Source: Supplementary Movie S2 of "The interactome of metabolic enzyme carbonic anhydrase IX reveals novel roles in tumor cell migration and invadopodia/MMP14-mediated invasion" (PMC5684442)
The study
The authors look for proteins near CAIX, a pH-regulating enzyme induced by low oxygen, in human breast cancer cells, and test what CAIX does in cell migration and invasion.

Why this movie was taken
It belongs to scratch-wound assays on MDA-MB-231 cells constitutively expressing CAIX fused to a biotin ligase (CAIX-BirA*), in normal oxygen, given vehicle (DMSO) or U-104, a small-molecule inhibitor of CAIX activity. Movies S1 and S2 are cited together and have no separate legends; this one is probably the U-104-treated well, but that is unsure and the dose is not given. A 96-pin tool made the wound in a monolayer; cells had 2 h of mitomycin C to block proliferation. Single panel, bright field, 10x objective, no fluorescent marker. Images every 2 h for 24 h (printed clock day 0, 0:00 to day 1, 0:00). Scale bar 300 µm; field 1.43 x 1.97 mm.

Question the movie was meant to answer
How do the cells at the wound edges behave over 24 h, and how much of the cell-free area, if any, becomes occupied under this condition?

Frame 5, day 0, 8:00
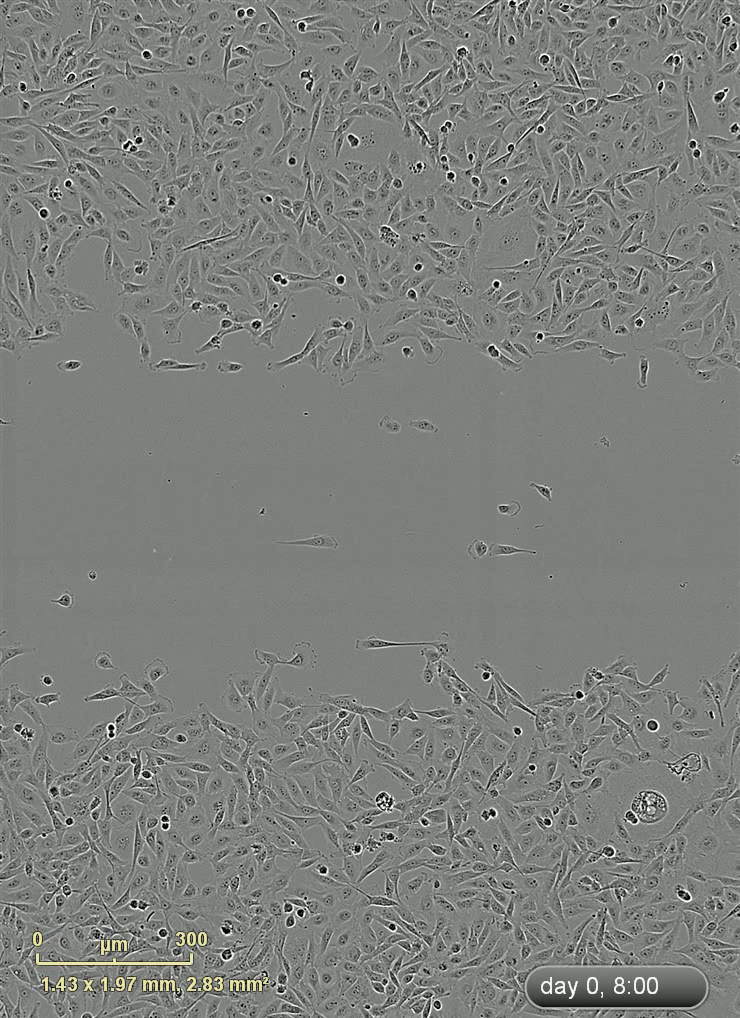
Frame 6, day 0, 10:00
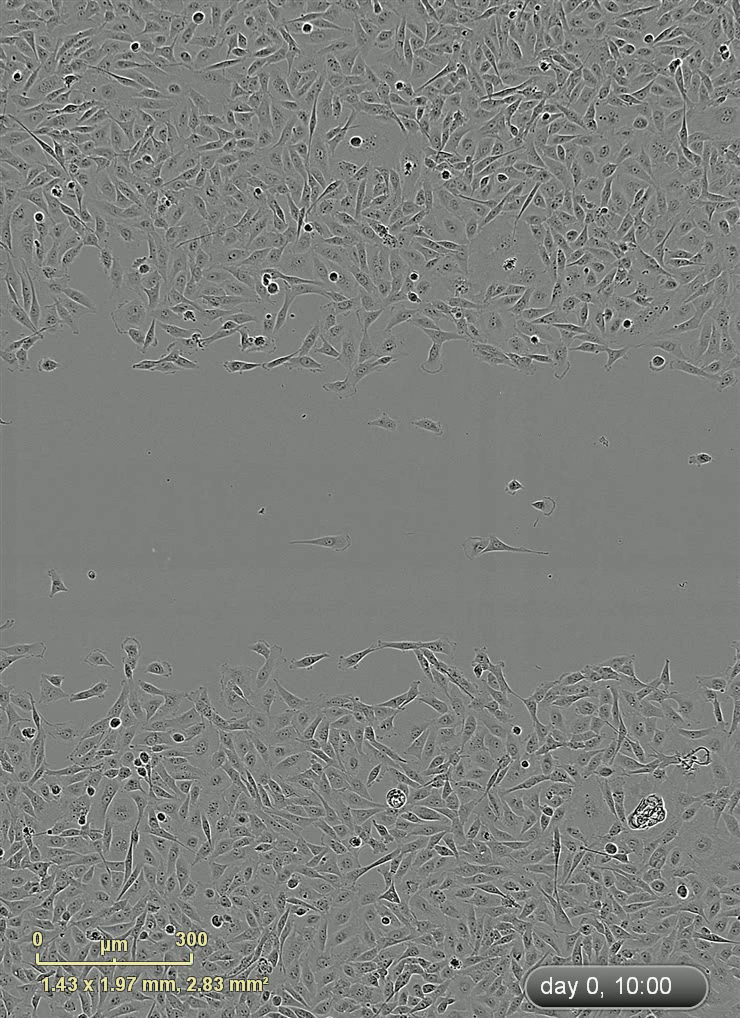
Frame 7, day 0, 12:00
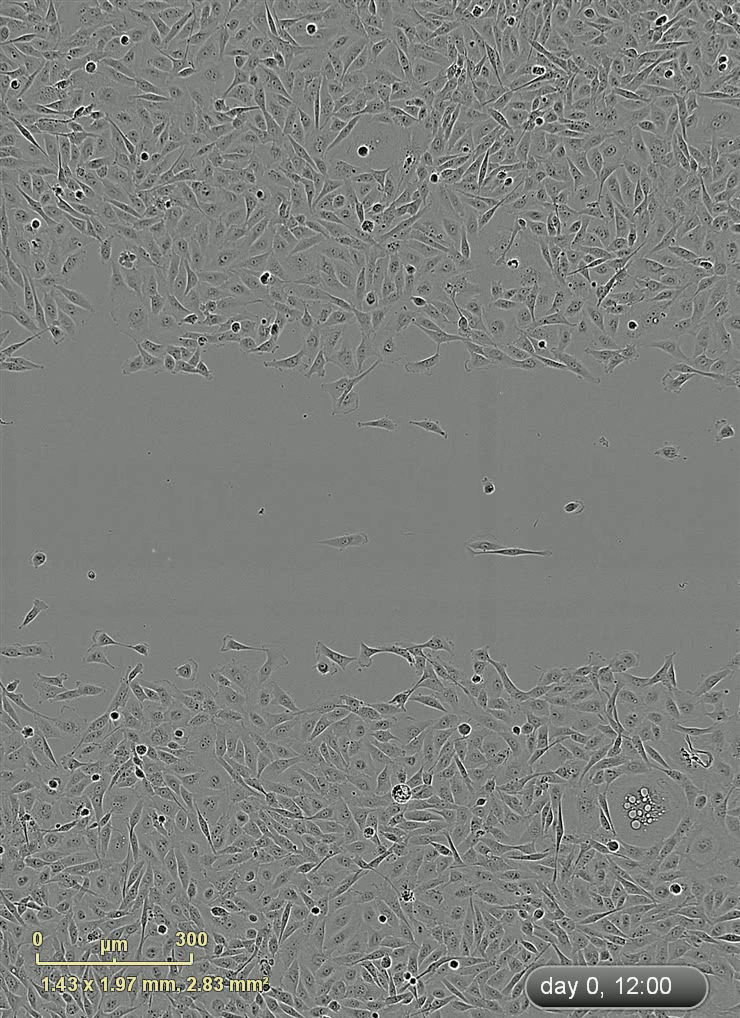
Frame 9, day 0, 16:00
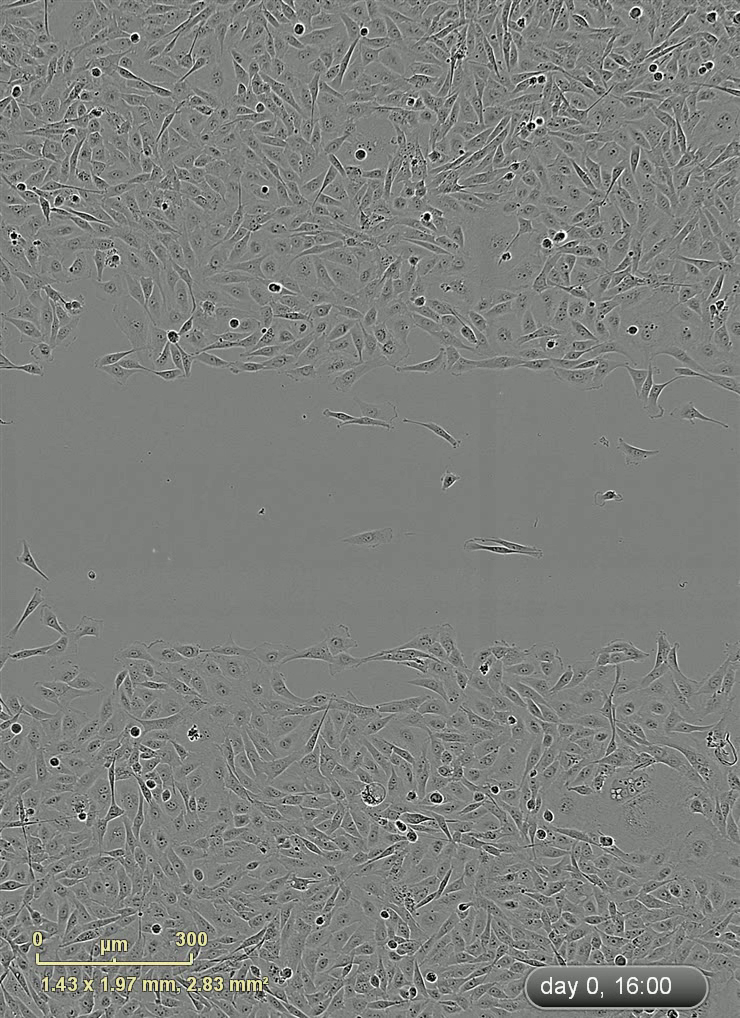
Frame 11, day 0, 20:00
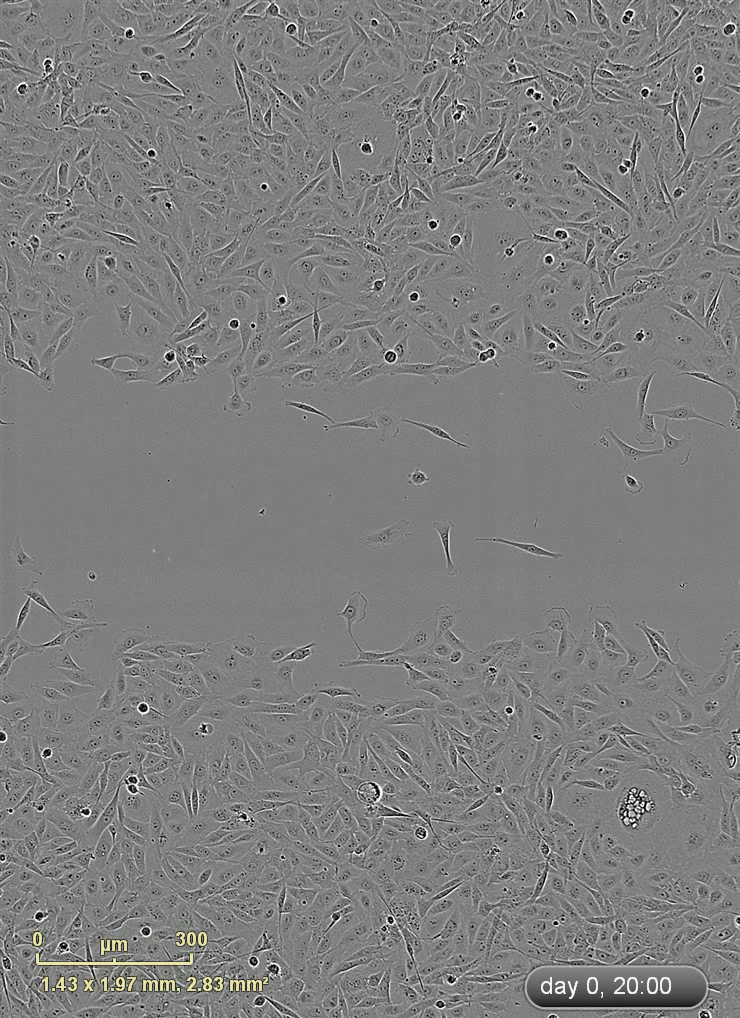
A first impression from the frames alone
Two stranded cells keep opposite, nearly straight courses along the wound for about 12 h, slowing together. Seen: linking positions frame to frame, the two cells pass each other between 8:00 and 10:00. One then keeps going one way along the wound and the other the opposite way, each about 180 to 210 µm from its 8:00 position by 16:00, with little displacement across the gap. Their steps shrink together, from about 60 to 70 µm per 2 h to about 20 to 30 µm per 2 h by 18:00 to 20:00. Both stay compact, without the long spindle or broad fan of other gap cells. Inference: this weakens the summary's claim that poor persistence limits closure. These cells are persistent but travel along the wound. The matched slowing could reflect a shared change in medium, drug or substrate, or separate ageing of two polarised cells. Identities are inferred across 2 h gaps, and the estimates come from contact sheets.

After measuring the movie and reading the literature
Two stray cells slow as the sheet stills
In one drug-treated well, two stray cells crawled in opposite directions along the wound and slowed, while the cell sheets on both sides of that wound, unlike those in the one vehicle well available, also became steadily less mobile.

What cannot be settled comes first: there is one treated and one vehicle well, sampled every 2 h, with no viability or pH measurement. Cause is therefore untested.

The two cells are among the few left in the gap after the scratch, near a small clump that breaks up in the first hours. From 10:00 to 20:00 one crawls left and the other right along the wound, whichever way they are linked earlier (straightness 0.97 and 0.91). Opposite directions, fixed debris and small drift exclude stage motion.

The pass between 8:00 and 10:00 is less certain. A dark cell and a paler cell with a right-facing lamellipodium must exchange sides. Their looks favour this; nearest linking says the opposite. With the pass each travels 242 µm along the wound by 20:00; without it, 172 µm and less straight. The paler cell carries a broad lamellipodium, contrary to the description.

Both slow, 57 to 32 and 68 to 31 µm per 2 h. This is a shared decline; step-by-step coupling is not significant after detrending, and the match ends after 20:00.

Do other cells slow too? Of four other long-tracked gap cells, three have lower average steps after 10:00, but none declines as cleanly as the pair, and one shows no decline over the pair's window. The cell sheets give a clearer answer. The share of patches that stay in place for 2 h rises from about 0.14 to 0.52, in both the top and bottom sheet. It survives added noise, is absent under a false shift, and is not a compression copy. The vehicle sheet stays at 0.03 to 0.09, with a weak rise at its bottom edge; it is also denser and higher in contrast.

I infer that the pair's slowing mostly reflects this well-wide trend. The sheet changes most after 18:00, later than the pair, so private ageing of two cells remains possible. U-104, crowding, spreading and toxicity are not separated.

Persistence is not limiting for these two selected cells. Other gap cells are mostly less straight, so poor persistence elsewhere is not refuted. Guidance along the scratch is possible but rests on unmatched counts.

The paper plots endpoint closure only; stray-cell positions match the 75 µM panel of Figure 3c. The nearest opened paper reports lower single-cell speed with another CAIX inhibitor in hypoxia. The pair is ordinary; the stilling of this well is what deserves replicate wells, doses, viability and 10-minute sampling.

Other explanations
1. Separate ageing or spreading of two polarised cells, similar by chance or by selection after viewing: about 25%. For: n = 2; detrended coupling not significant; other gap cells irregular. Against: the sheet stills in the same well.
2. Identity swap at 8:00 to 10:00: 25 to 30%. For: nearest linking gives it. Against: appearance. It removes the pass, not the opposite courses from 10:00.
3. Stage drift: excluded by opposite directions, fixed debris and small drift.
4. Guidance along the scratch: about 25%, as the reason for moving along the wound. For: 72% of 57 elongated detections within 30 degrees of the wound axis, against 32% of 22 in vehicle. Against: repeated, unmatched detections; no groove visible in an uninformative compressed background.
5. Repulsion after meeting: about 15%; contact is not sampled and would not explain ten hours of slowing.
6. Measurement artefact in the sheet: about 5% for the rise itself. The first, thresholded version was biased (blocks fell 241 to 103), but unthresholded, clipped, noise, false-shift and split-sheet tests agree. Density and contrast may inflate the difference from vehicle.
7. Crowding or spreading rather than drug: cannot be excluded; sheet cells flatten over time in this well.

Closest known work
PMC8584155 (opened, passages), the nearest: CAIX inhibitor VD11-4-2 lowers single-cell speed of CAIX-positive breast cancer cells by 20 to 26% and keeps MDA-MB-231 cells in hypoxia from reaching maximum hourly speed; no significant change in normoxic MDA-MB-231. Same: CAIX inhibition and cell speed over time. Differs: inhibitor, hypoxia-induced CAIX, cells on matrix rather than a wound; no progressive stilling of a sheet in what I read.
PMC8833404 (opened, passages): MDA-MB-231 cells show distinct morphotypes; small rounded cells with a large lamellipodium migrate in an amoeboid-like mode. Same: compact motile cells. Differs: no wound or CAIX inhibitor.
Not opened, search openings only: PMC6928609 and PMC9909558 (CAIX inhibitors), PMC7177698 (pH gradient directs MDA-MB-231 migration), PMC4506581 (IncuCyte assay modelling).
Left as new: the within-well fall in sheet mobility over 24 h in one U-104 well; not found in the passages and search openings I saw, which is a limited search.

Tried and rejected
Nearest linking as truth for the pair: swaps identities. Whole-frame correlation as drift measure in vehicle: peak about 0.02, too weak, so vehicle drift is only weakly bounded. Thresholded static-block fraction: biased by falling contrast, replaced. Uniform-turning null for straightness (P about 0.003): too weak, because motile cells are persistent and the pair was chosen after viewing. Search for scratch grooves: uninformative. Whether all gap cells slow on the same clock: not supported cleanly.

